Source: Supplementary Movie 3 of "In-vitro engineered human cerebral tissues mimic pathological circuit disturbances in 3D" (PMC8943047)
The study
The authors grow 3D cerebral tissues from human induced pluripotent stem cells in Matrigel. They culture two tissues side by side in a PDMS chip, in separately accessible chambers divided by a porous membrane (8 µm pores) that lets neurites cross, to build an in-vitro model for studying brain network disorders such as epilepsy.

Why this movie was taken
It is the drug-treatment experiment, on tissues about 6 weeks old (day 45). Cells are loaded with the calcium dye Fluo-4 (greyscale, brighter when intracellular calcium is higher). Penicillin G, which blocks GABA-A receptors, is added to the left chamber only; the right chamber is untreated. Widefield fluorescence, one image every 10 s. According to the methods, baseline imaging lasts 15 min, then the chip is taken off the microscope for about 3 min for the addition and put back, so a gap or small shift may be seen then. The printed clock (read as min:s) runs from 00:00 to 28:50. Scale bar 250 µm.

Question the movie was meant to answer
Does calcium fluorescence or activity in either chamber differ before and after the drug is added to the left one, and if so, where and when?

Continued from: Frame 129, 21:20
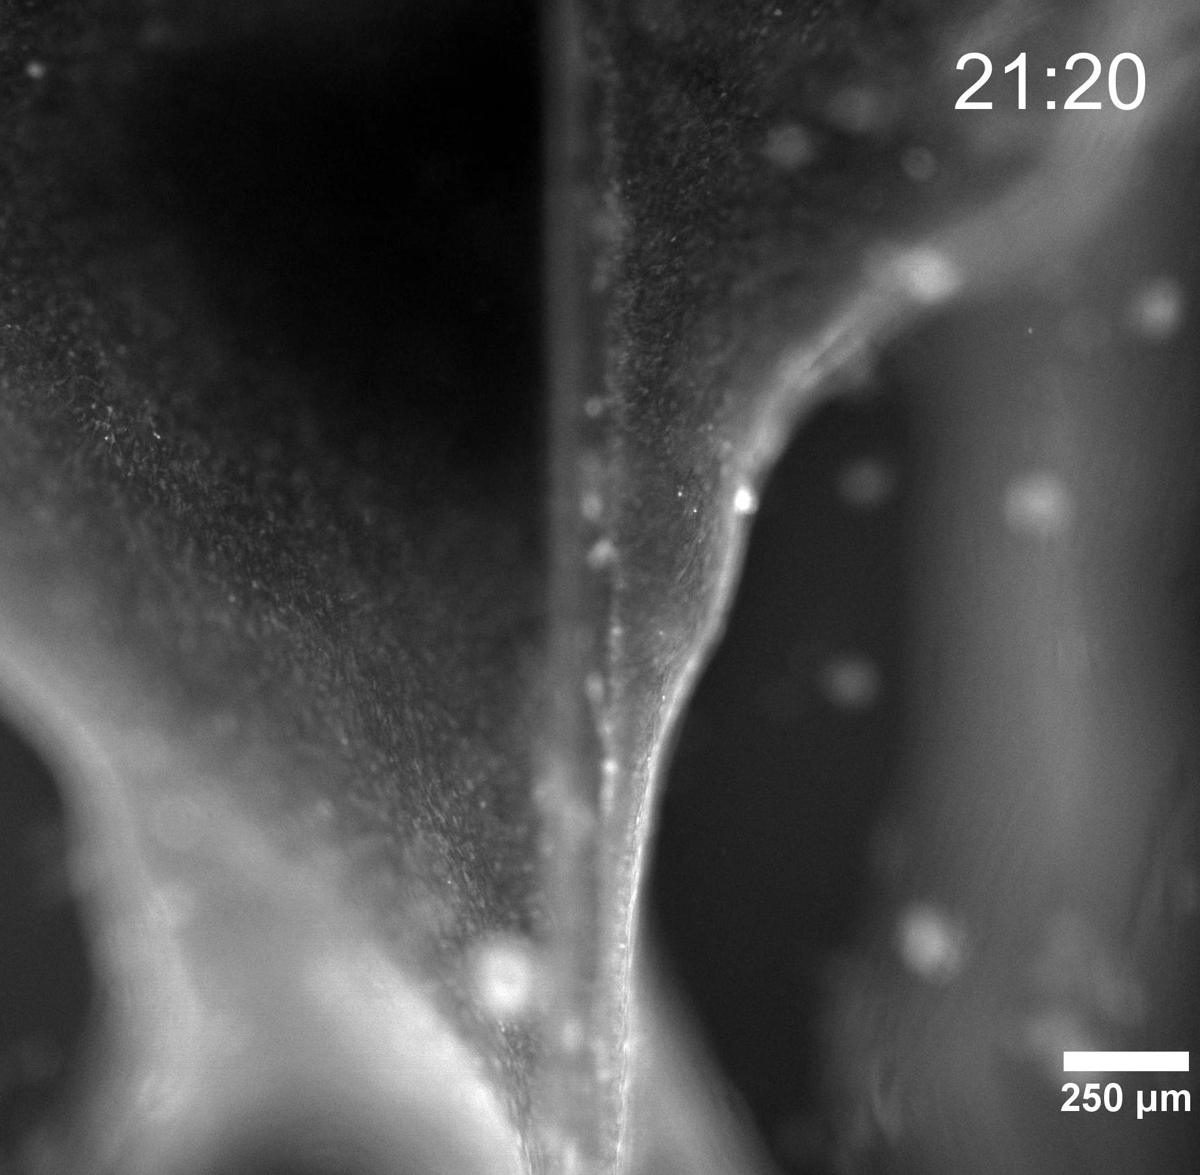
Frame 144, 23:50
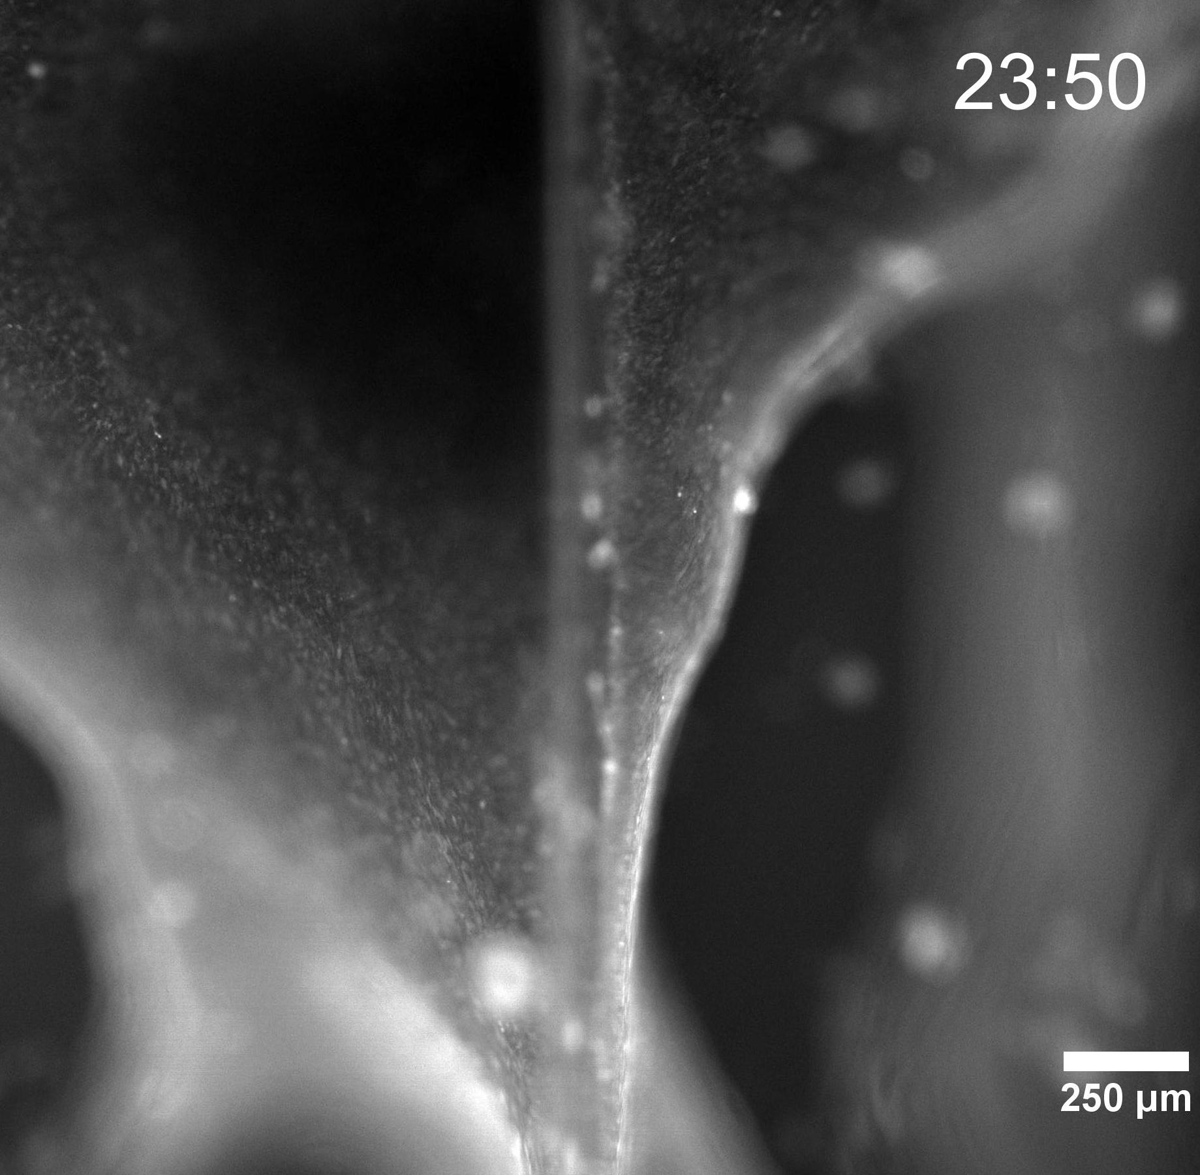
The membrane-side group in the treated chamber keeps pulsing as a unit. All three cells light in the same image at 21:50 and again at 22:50, with the lowest fading first, and go dark between. Intervals of about a minute are far slower than ordinary epileptiform discharges, though faster firing within a pulse could not be resolved.

Other cells or small clumps still act alone. A blurred round body within the left part of the thick tissue becomes distinctly brighter by 23:50. It lies about 240 µm from the body that lit at 18:30, so a different cell or clump is probably responding. One cell on the upper slope dims while its neighbour stays lit. A sharp spot near the slope's lower end flares at 23:10 to 23:20, in the place where it flashed at 14:20 and 18:10, so it is a cell with repeated transients and not passing debris.

The sheet as a whole shows no abrupt change, so no synchronous, seizure-like calcium rise is captured some 13 minutes after handling.

The untreated tissue shows no new calcium rise: its diffuse glow weakens slightly, fitting bleaching, and its dense-edge spot stays bright. The body on the upper edge slides about 50 µm further and slows, supporting loose material coming to rest. No timing links the membrane-band spots to the treated side.

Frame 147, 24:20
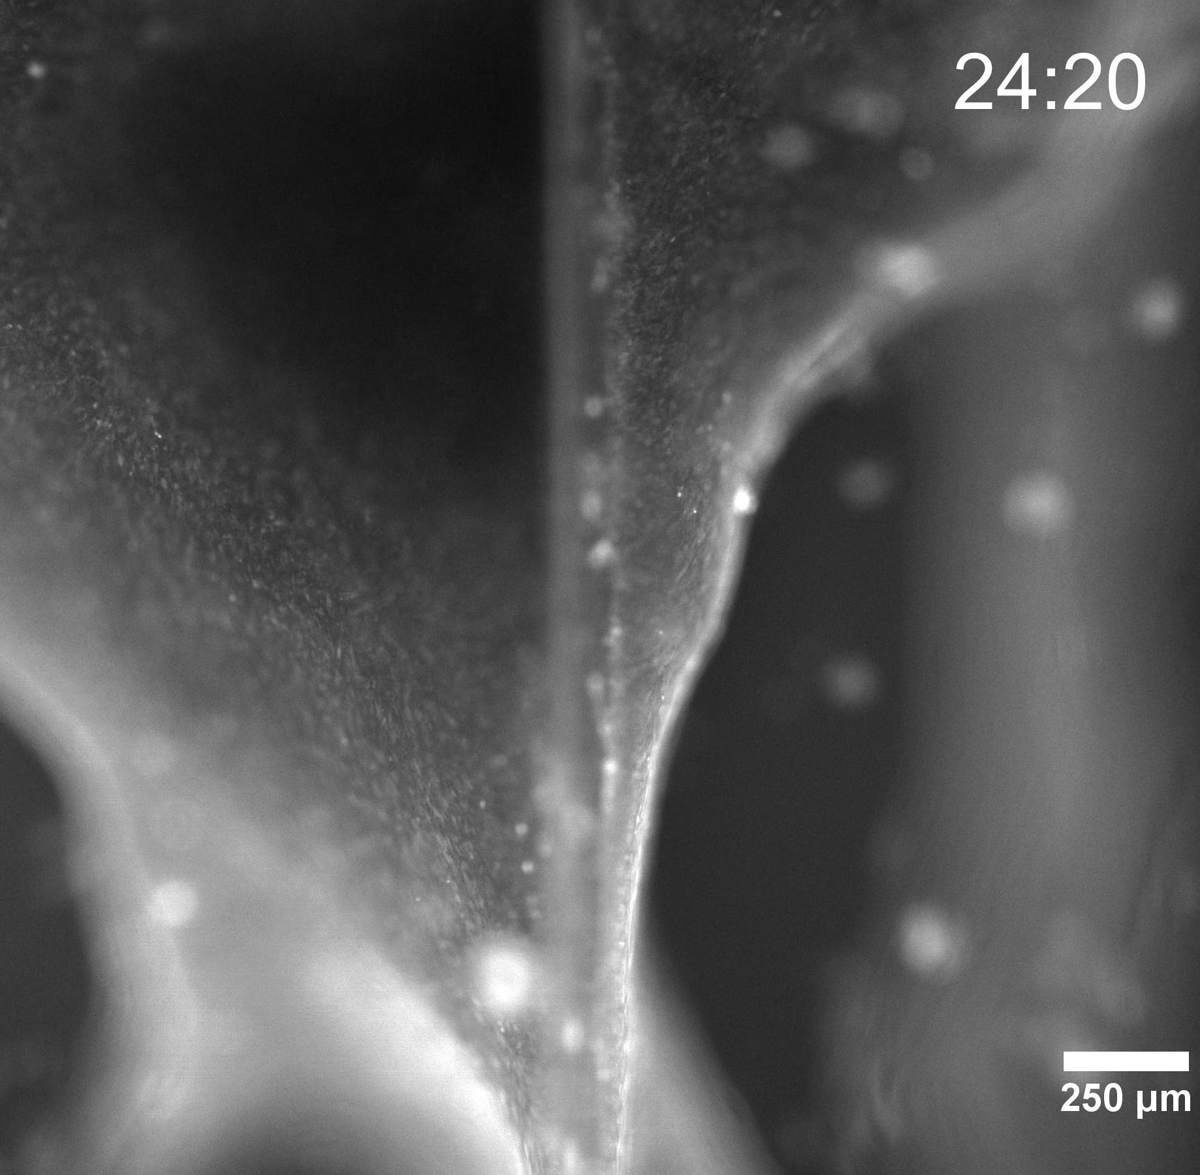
The small group of cells beside the membrane in the treated chamber again raises calcium almost together. The three cell-like spots, spanning roughly 170 µm, are dark at 23:50 and all lit ten seconds later; the lowest fades over the next 20 s while the upper two persist. This repeats the joint pulses at 21:50 and 22:50, with the same cell fading first, so chance is an unlikely explanation. Neighbouring cells keep their sharpness, which argues against a focus change. The whole field, dark spaces included, brightens in the same image; that is a display or illumination step and not calcium, and the spots rise well beyond it. A fainter spot just above them brightens by 24:20.

Synaptic input, gap junctions or released ATP could link the onsets. In other human stem-cell-derived networks early synchrony depended on gap junctions and survived GABA-A block [PMC5845705], so penicillin may favour such recruitment without being needed for it. Sampling every 10 s cannot show which cell leads.

The round body in the left part of the thick tissue completes a separate transient, peaking at 24:10 and partly fading without moving.

The broader sheet stays quiet and the untreated tissue holds steady. One membrane-band cell dims instead of joining, so there is still no evidence of spread across the membrane.

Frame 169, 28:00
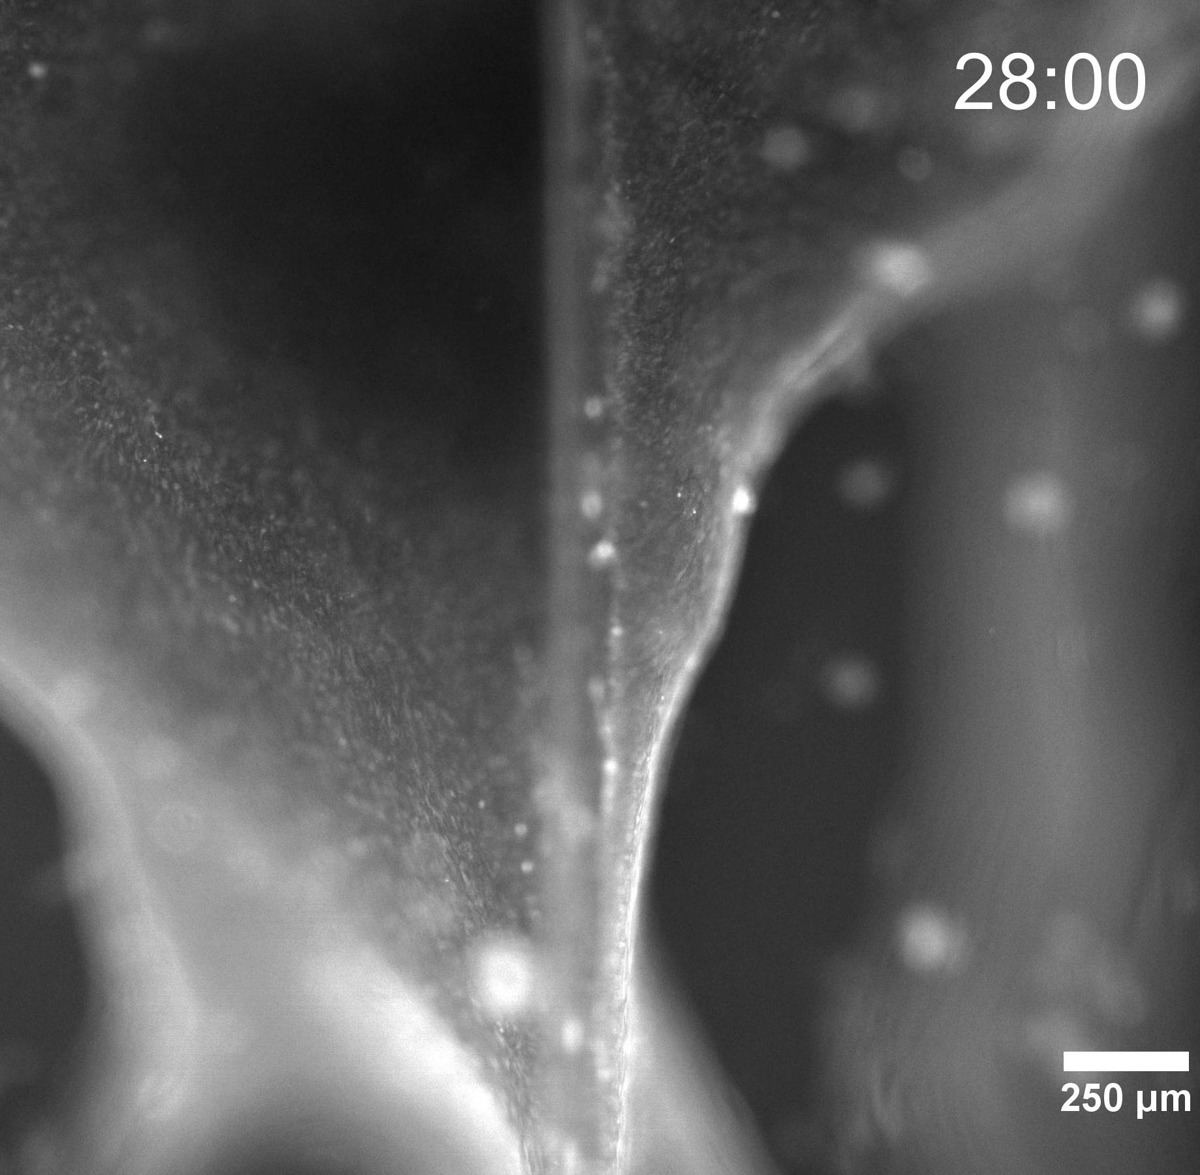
The membrane-side group in the treated chamber pulses faster, then changes its pattern. The upper two cells light at about 24:50, 25:30, 26:00 and 26:20, with the lowest clearly joining most of these pulses. All three light again at 27:10, after which the lowest fades and the upper two stay bright to 28:00. More frequent pulses and then a held rise fit growing excitation of this one group, but calcium overload in stressed cells is also possible.

Other cells or small clumps keep firing alone. The round body in the left part of the thick tissue has gone dark by 25:00. A similar body in the adjoining dark space is bright at 25:30 and gone by 26:10; it lies roughly 270 µm away, so a second cell firing is likelier than the first one moving. The repeating slope cell flashes at 25:40. A broader patch on the tissue's upper left edge is newly bright at 28:00, possibly another onset.

The fine-grained sheet shows no shared burst. Its diffuse glow has crept up steadily since handling, to about twice its baseline contrast over the neighbouring dark space. A slow calcium rise could do this, but on the slope the grain of individual cells has not brightened with it, so stray light from the raised thick tissue is at least as likely.

Membrane-band cells flare separately, one at 25:00 and another strongly at 26:20, as at baseline. The untreated tissue and its dense-edge spot stay steady.

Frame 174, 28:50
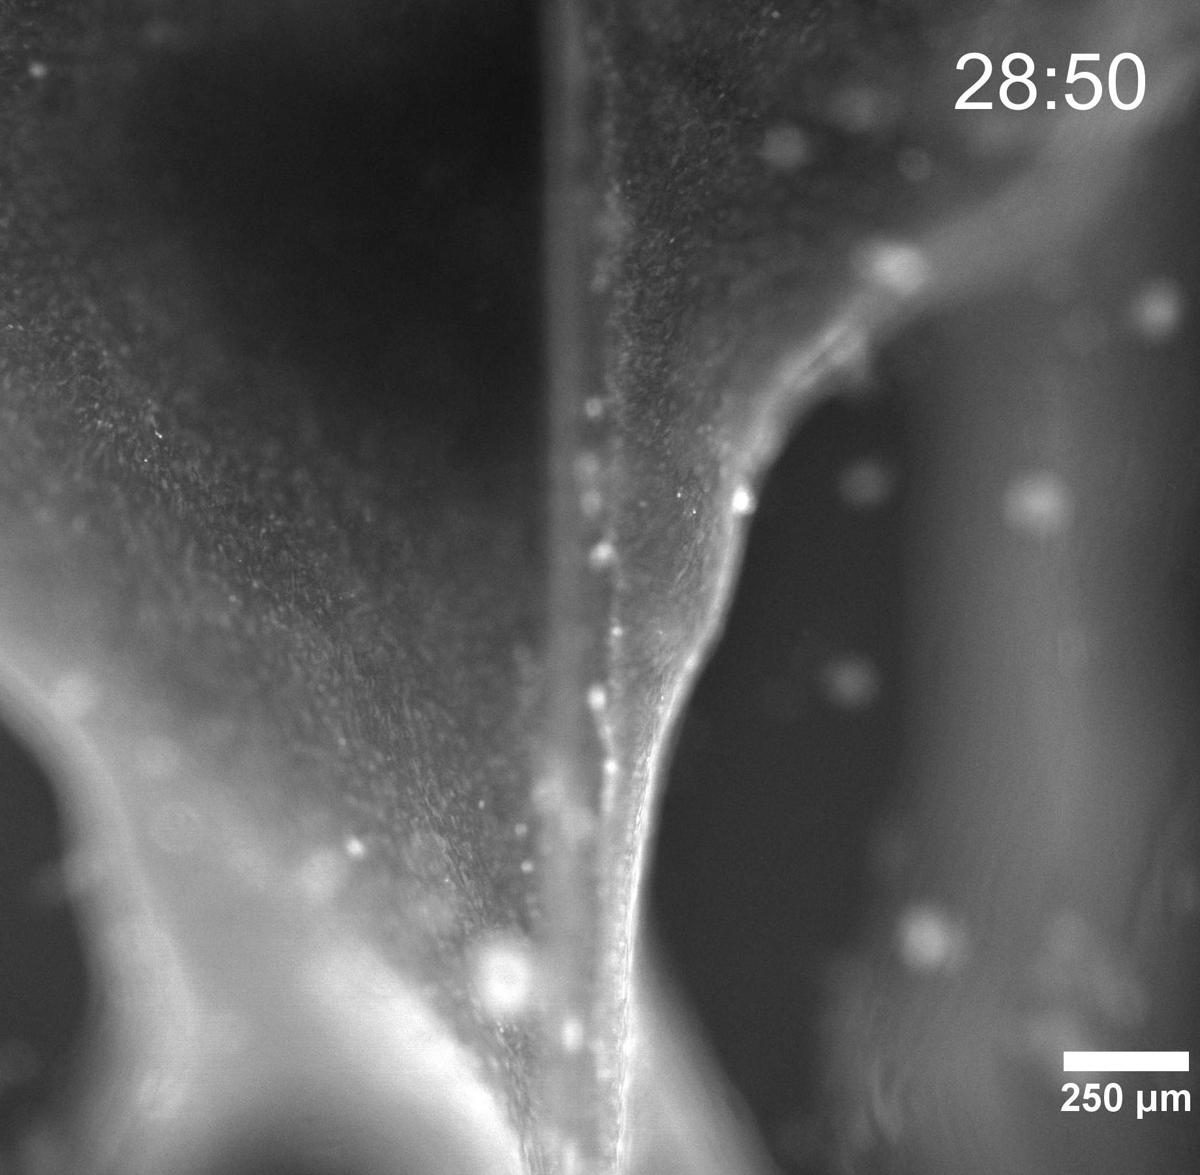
Two neighbouring cells or small clumps on the treated tissue's lower slope probably raise calcium together. A sharp spot, faintly rising since about 28:00, and a blurred patch about 95 µm away, likely at another depth, both brighten abruptly at 28:20; the spot dims slightly by 28:50. The patch lies where the round body brightened at 17:40, so it is probably the same cell or clump firing again. Local synapses, gap junctions or ATP could link the two. The upper-left edge patch stays lit, fitting a slow rise rather than a brief burst, and the upper two cells of the membrane-side group remain bright to the end.

In the membrane band, one cell begins to brighten in the same image as the slope pair, some 570 µm away, and by 28:40 gives the strongest membrane-band flare since the drug. That is faster than typical glial waves, and although synapses could do it, similar flares occurred at baseline, so one coincidence does not show transmission. Another band cell fades, and a faint spot appears above it by 28:40.

The recording ends with the untreated tissue steady. Slow transients in the treated chamber are far more frequent than before penicillin, and one small group pulses in step, but refocusing after handling confounds that comparison. No sustained network-wide calcium burst or spread across the membrane is shown.

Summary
Young neurons admit calcium when they fire, and Fluo-4 reports the rise. Penicillin G blocks GABA-A chloride channels, so it should release firing in the left tissue if GABA is already inhibitory there. Working synapses across the membrane could pass that activity on. Before the drug, both tissues were quiet overall, but about ten membrane-band cells flared, some repeatedly, with no shared timing. One still image fills 07:40 to 10:40, the handling gap.

At 10:50 the left tissue's thick part was about twice as bright, together with displaced bodies and opposite changes within the untreated side. It dimmed only partly and stayed well above its 00:00 level. From 12:10 a pair of cells beside the membrane in the treated chamber pulsed in step to the end, often with a third (18:10, 19:50, 21:50, 22:50, 24:00, 27:10). Other cells and clumps there flared alone for tens of seconds, some repeatedly. The untreated tissue's dense-edge spot was bright from 00:00, so it is not a drug response.

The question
Yes, the two chambers differ after the drug, but the cause is not secured. Counted the same way over equal periods, local flares in the left chamber rose from 3 at baseline to about 40 after the drug. Those in the membrane band and untreated tissue did not rise (28 to 15–24, and 10 to 4–9). The left tissue also kept a brighter broad glow from 10:50. Partial disinhibition fits, but the step coincides with handling, the tissue then moved, sharper focus would reveal more cells, and no vehicle control is shown. Whole-field brightness steps (19:30 to 21:20, and 24:00) also make small late differences in glow unreliable. The untreated tissue shows no clear lasting rise, and no site there followed the pulsing pair, so no spread is seen. A membrane-band cell and two slope cells rising together at 28:20 is a single coincidence. Firing faster than the 10 s sampling could be missed.

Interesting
1. The membrane-side pair rose and fell almost identically for over 16 minutes, while the grain beside it kept its focus. I am confident the synchrony is real and unsure whether the drug caused it. In other human stem-cell-derived networks the earliest synchrony depended on gap junctions and survived GABA-A block [PMC5845705]. Image faster, then block gap junctions, ATP receptors or glutamate receptors separately.

2. Membrane-band cells flared independently before and after the drug. They could be migrated progenitors or glia with internal calcium release rather than firing neurons. I am fairly sure of the independence, not of identity. Stain for SOX2, GFAP and MAP2, and test tetrodotoxin against store depletion.

3. The treated tissue's lower edge rose roughly 115 µm between 10:50 and 19:20, most of it by 14:00, while the membrane stayed put. It probably settled after handling; active contraction or swelling is possible. I am confident of the movement, not the cause. Compare vehicle addition, with and without a myosin inhibitor, using a calcium-independent reference dye and focus stacks.

